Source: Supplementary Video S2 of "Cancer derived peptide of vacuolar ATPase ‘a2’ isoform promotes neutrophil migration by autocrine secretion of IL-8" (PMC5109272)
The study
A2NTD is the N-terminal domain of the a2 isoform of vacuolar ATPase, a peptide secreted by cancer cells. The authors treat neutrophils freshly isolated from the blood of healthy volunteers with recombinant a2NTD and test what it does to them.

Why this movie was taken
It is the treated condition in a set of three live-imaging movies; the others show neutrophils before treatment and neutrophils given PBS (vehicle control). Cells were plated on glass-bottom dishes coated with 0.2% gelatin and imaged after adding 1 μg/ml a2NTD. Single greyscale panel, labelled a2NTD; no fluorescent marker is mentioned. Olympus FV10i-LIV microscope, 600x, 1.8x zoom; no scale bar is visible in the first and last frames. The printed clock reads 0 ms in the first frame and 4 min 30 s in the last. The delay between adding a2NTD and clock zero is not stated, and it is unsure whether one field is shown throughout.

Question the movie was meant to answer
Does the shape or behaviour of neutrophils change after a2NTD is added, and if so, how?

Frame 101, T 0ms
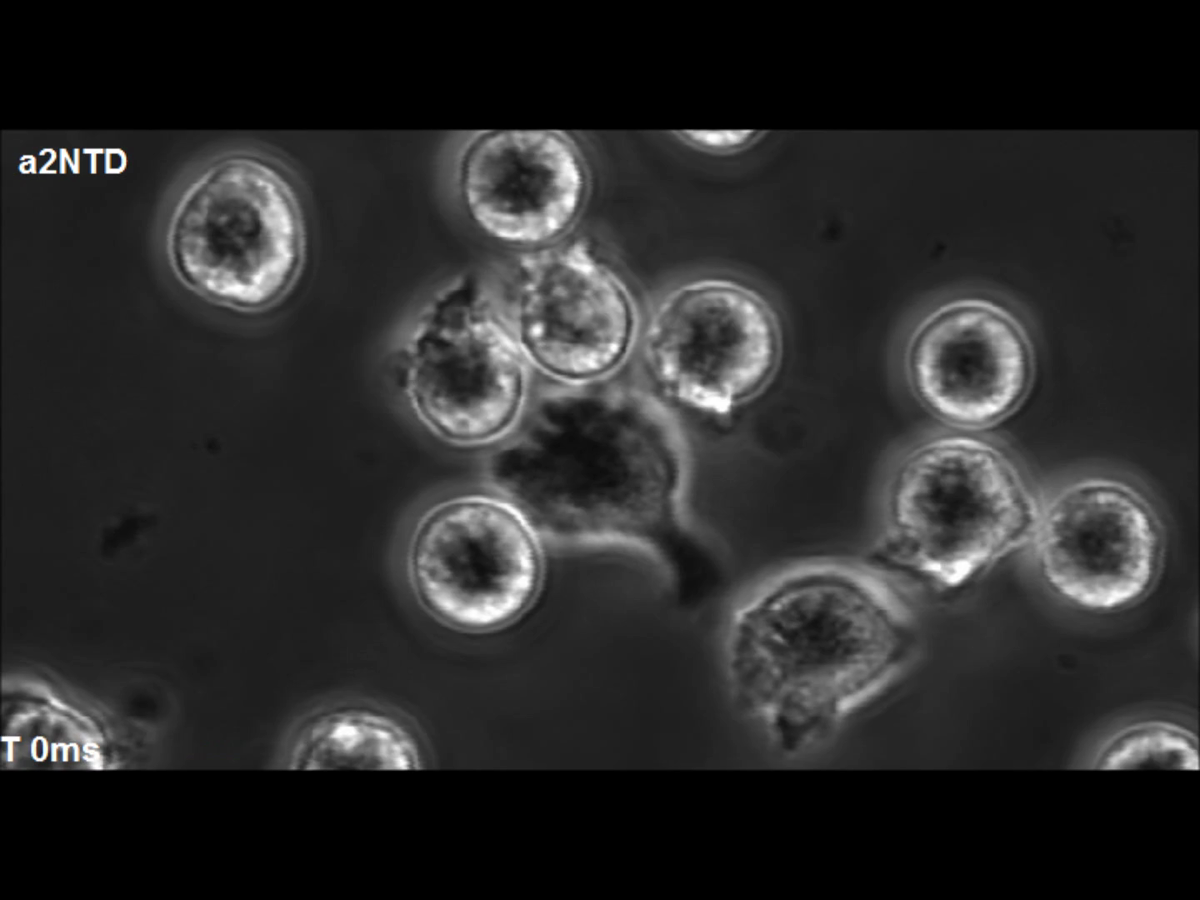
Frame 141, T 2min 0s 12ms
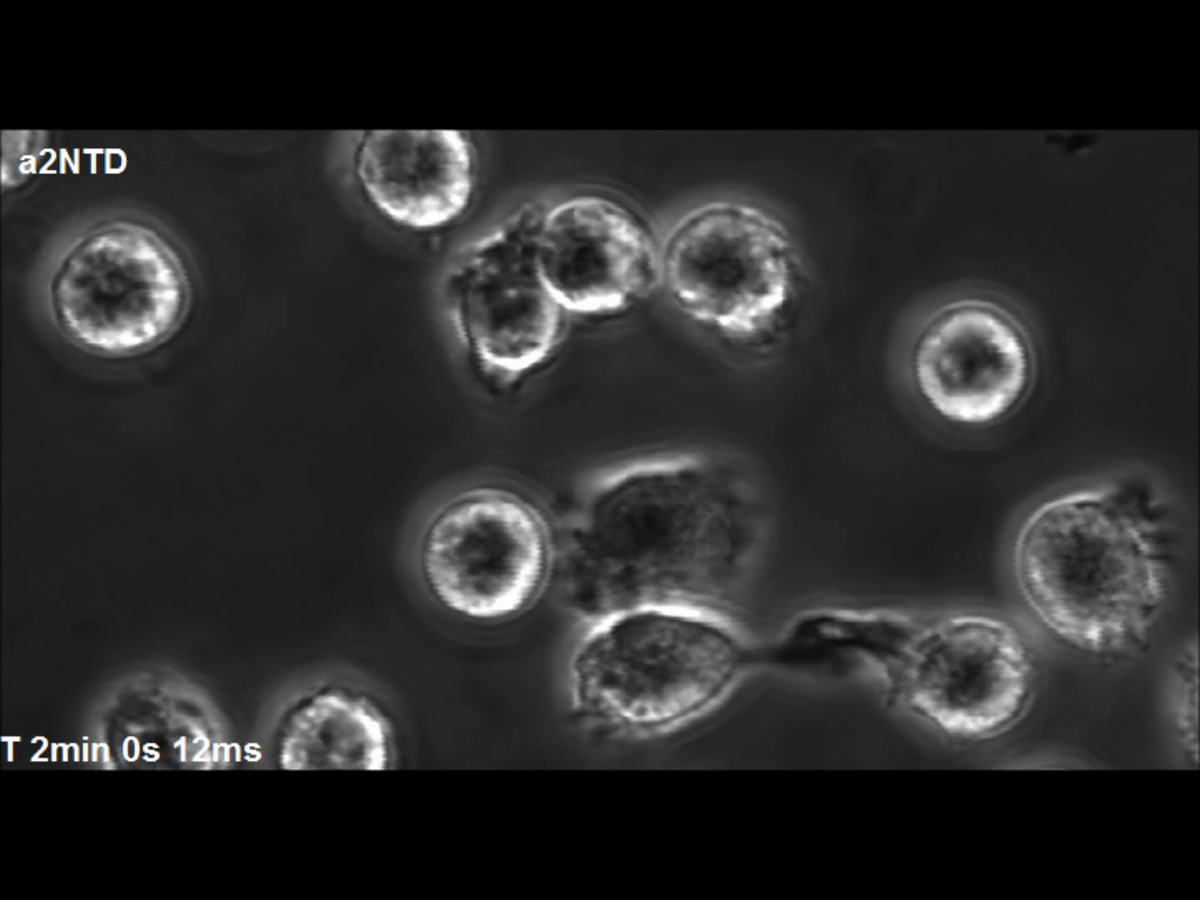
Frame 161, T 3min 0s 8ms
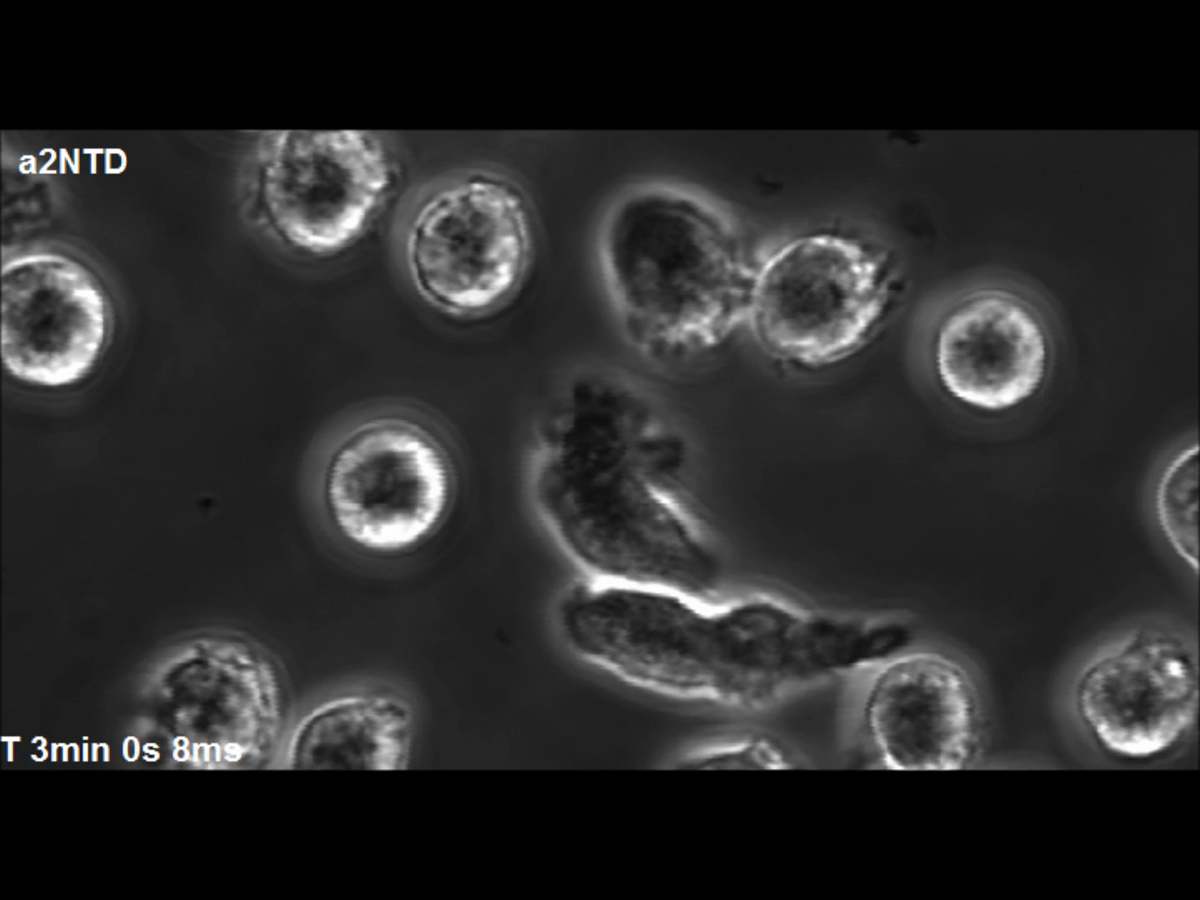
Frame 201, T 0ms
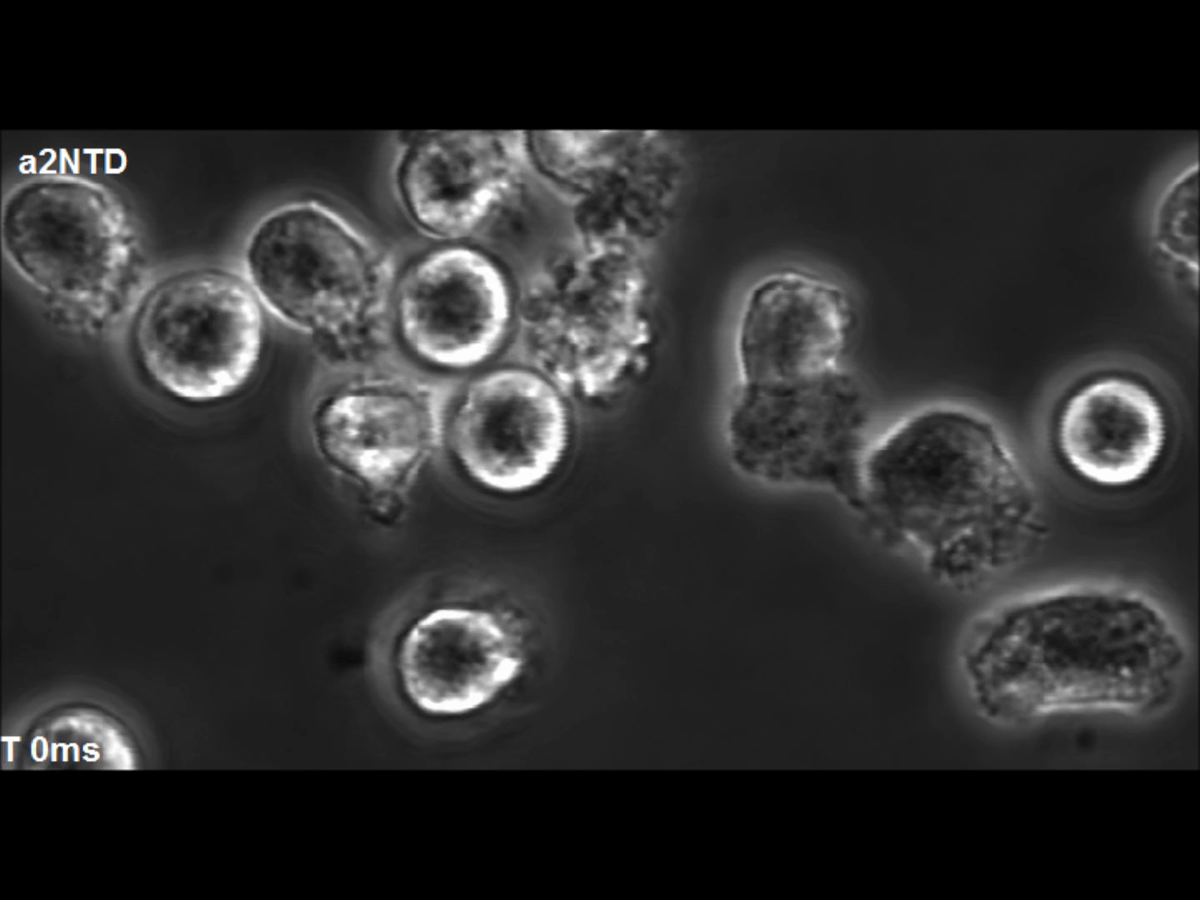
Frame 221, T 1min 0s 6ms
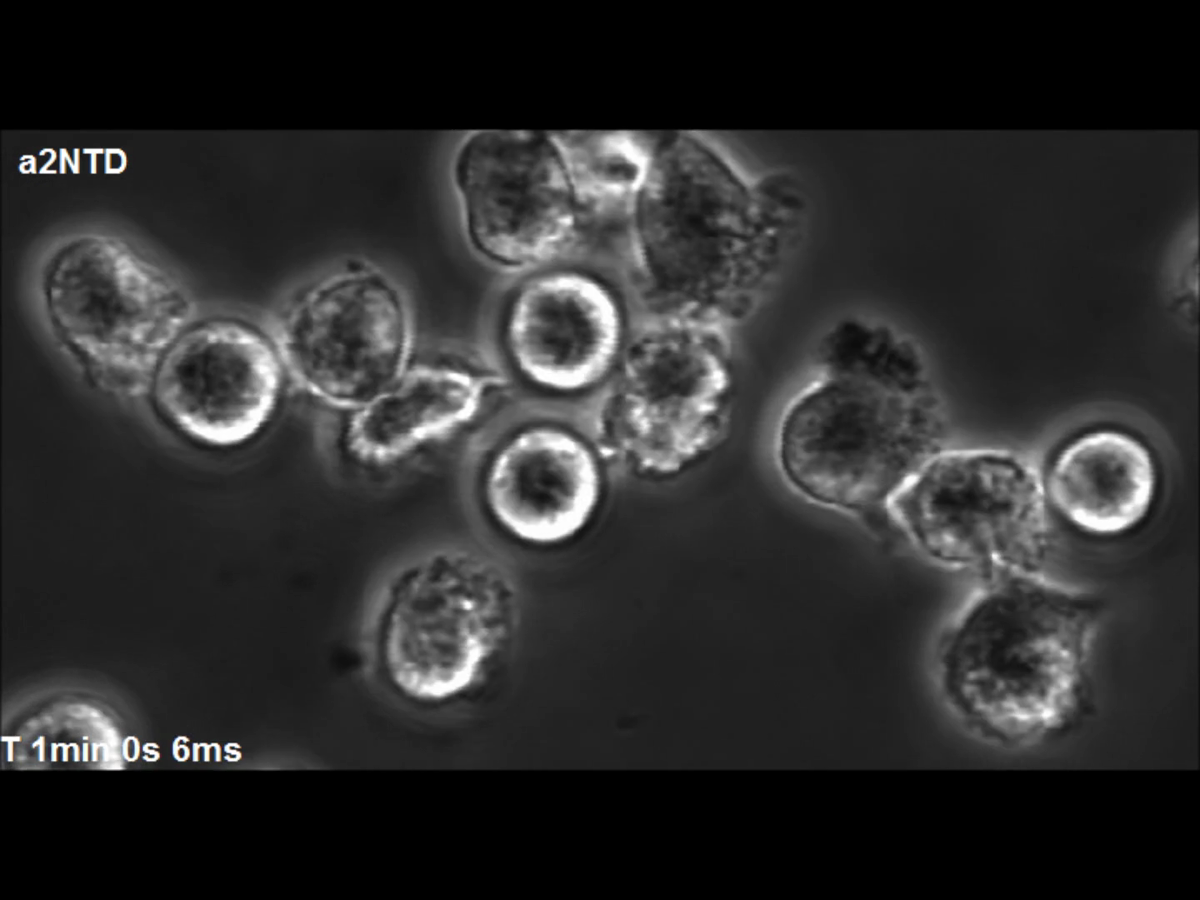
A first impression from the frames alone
A round body drains through a narrow neck into a dark flat sheet, a possible recurring way of reversing direction. Seen: in the second recording a narrow tail-like process lengthens, the body rounds up, then shrinks beside a growing granular sheet until only the sheet is left. A similar body-plus-sheet arrangement appears in two other places, and in both the body dwindles as the sheet widens. Known: neutrophils usually turn by steering an existing front, and their uropod is held in a contractile state. Inference: a held tail may switch to a front and cytoplasm may be squeezed through it, turning the cell round without a gradual turn. In the two third-recording examples overlapping cells could imitate this, and at the top a second bright cell does overlap.

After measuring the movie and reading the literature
White blood cell falls back on its tail
In one of four tailed neutrophils that could be followed, the crawling front collapsed into a ball, the ball emptied within about a minute into a flat sheet on the tail side, and the cell then set out again in its old direction with a tail in almost the same spot, so this clearest example is not a lasting reversal.

Key tests cannot be done: there is no membrane, nuclear, actin or adhesion marker, no fixed mark on the glass, and only one image every 30 s. The mechanism is therefore inferred throughout.

Neutrophils mostly turn by steering an existing front. The first reader proposed that a tail had become a front, with the body draining through it. The draining is clear in one cell. In the second recording a polarised cell has ruffles at upper left and a tail at lower right. It becomes a bright sphere joined to a thin dark piece; 30 s later the sphere has shrunk from 132 to 103 px beside a granular sheet, and 30 s after that only the sheet is left, at nearly twice its area (hand traced). Steady neighbours and unchanged cell numbers make drift or a hidden second cell unlikely.

The sequel speaks against a lasting reversal. At first the tail tip does not advance; the body moves away from it. After the sheet stage the front is back at upper left within one time point, and then a tail is back at lower right. My first measure of its place used a narrow search box that might have forced agreement, so I repeated it over a wide area: the end lies within about 18 px of its position 4.5 min earlier. No separate tail is detected there between, so a continuous anchor is not shown.

Only 1 of 4 tailed cells gives this whole cycle. A neighbour moves along its tail towards its far end and then ruffles towards the old side, but with no body-plus-sheet stage. The top cell of the third recording probably empties into a sheet and ends with a tail on the opposite side; this looks more like a real reversal, but the field edge and a bright cell hide part. A fourth keeps its tail and does not collapse. The upright pair has no recorded past.

I favour collapse of the front and respreading on a tail foothold. More active CD11b in the treated population fits (figure 2) but says nothing about this cell. New protrusion at the tail, or attachment to the neighbour, may contribute. Control cells stay round, so dependence on the peptide rather than on crawling cannot be judged.

The source paper reports adhesion and polarisation only. Nearest is PMC8595366, where light-driven reversals can be transient and the old polarity returns; rear pseudopods and tail retraction failure are also known. What is left is one unprompted round-up-and-relaunch cycle. Imaging at 1-5 s with markers on sparse cells would decide it.

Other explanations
1. True repolarisation, tail becoming a working front: about 20% for cell 1, the leading reading for the top cell of recording 3 if its sheet is its own. For: sheet on the tail side; small tail on the old body side at 275. Against in cell 1: old direction back within about 30 s.
2. Overlapping cells: about 5% for cell 1, about 30% for the top cell. Cell counts are constant around cell 1, but no membrane or nuclear marker.
3. Attachment to a neighbour instead of the glass: about 10%. Tail 1 points to cell 2 and tail 2 reaches another cell. Against: tail 1 is at the same place at 175-195, after cell 2 has moved away.
4. Drift, flow or refocus: about 5%. No clock reset inside the event, neighbours steady at 105-145. Round neighbours do drift later, and no fixed mark excludes slow stage drift.
5. Dying or blebbing cell: unlikely, as it crawls to frame 200.

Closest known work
Nearest: PMC8595366 (opened, passages). HL-60 cells in channels driven to reverse by light; motion flips about 27 s after stimulation and some cells repolarise only transiently, then regain their original polarity. Same: temporary movement towards the rear, then return. Different, and what is left: no confinement or imposed stimulus, a visible round-up and body-to-sheet transfer, and a tail returning to one spot.
PMC5614560 (opened, passages): HL-60 in collagen; a new pseudopod emerges from the rear. Different: 3D, no emptying into a sheet.
PMC3808352 (opened, passages): FLNa-null mouse neutrophils fail to retract the uropod and elongate. No fall-back described in what was read.
PMC9630475 (opened, passages): uropod retraction defect in infected human neutrophils; oscillation and reverse migration in channels in control and infected cells.
PMC10553818 (opened, passages): stimulation at the back gives U-turns or depolarisation.
PMC3897492 (opened, passages): primary neutrophils oscillate in opposing gradients; shape not described there.
Found, not opened: PMC10431918, PMC13694715 (uropod detachment).

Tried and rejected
Frame-level timing: each image is repeated 10 times. Upright pair as a reversal: no earlier polarity. Boxed tail detector: window too tight, so repeated without it; the position result held, the continuous-anchor idea did not gain support. Shape classifier: non-round 0 of 18 (early recording 1), 18 of 44 (recording 2), 13 of 22 (recording 3), 1 of 81 (S3), but 6 of 26 in S1, where frames show only round cells; touching pairs are the probable reason, not checked, so it carries no weight. Areas are hand traced.

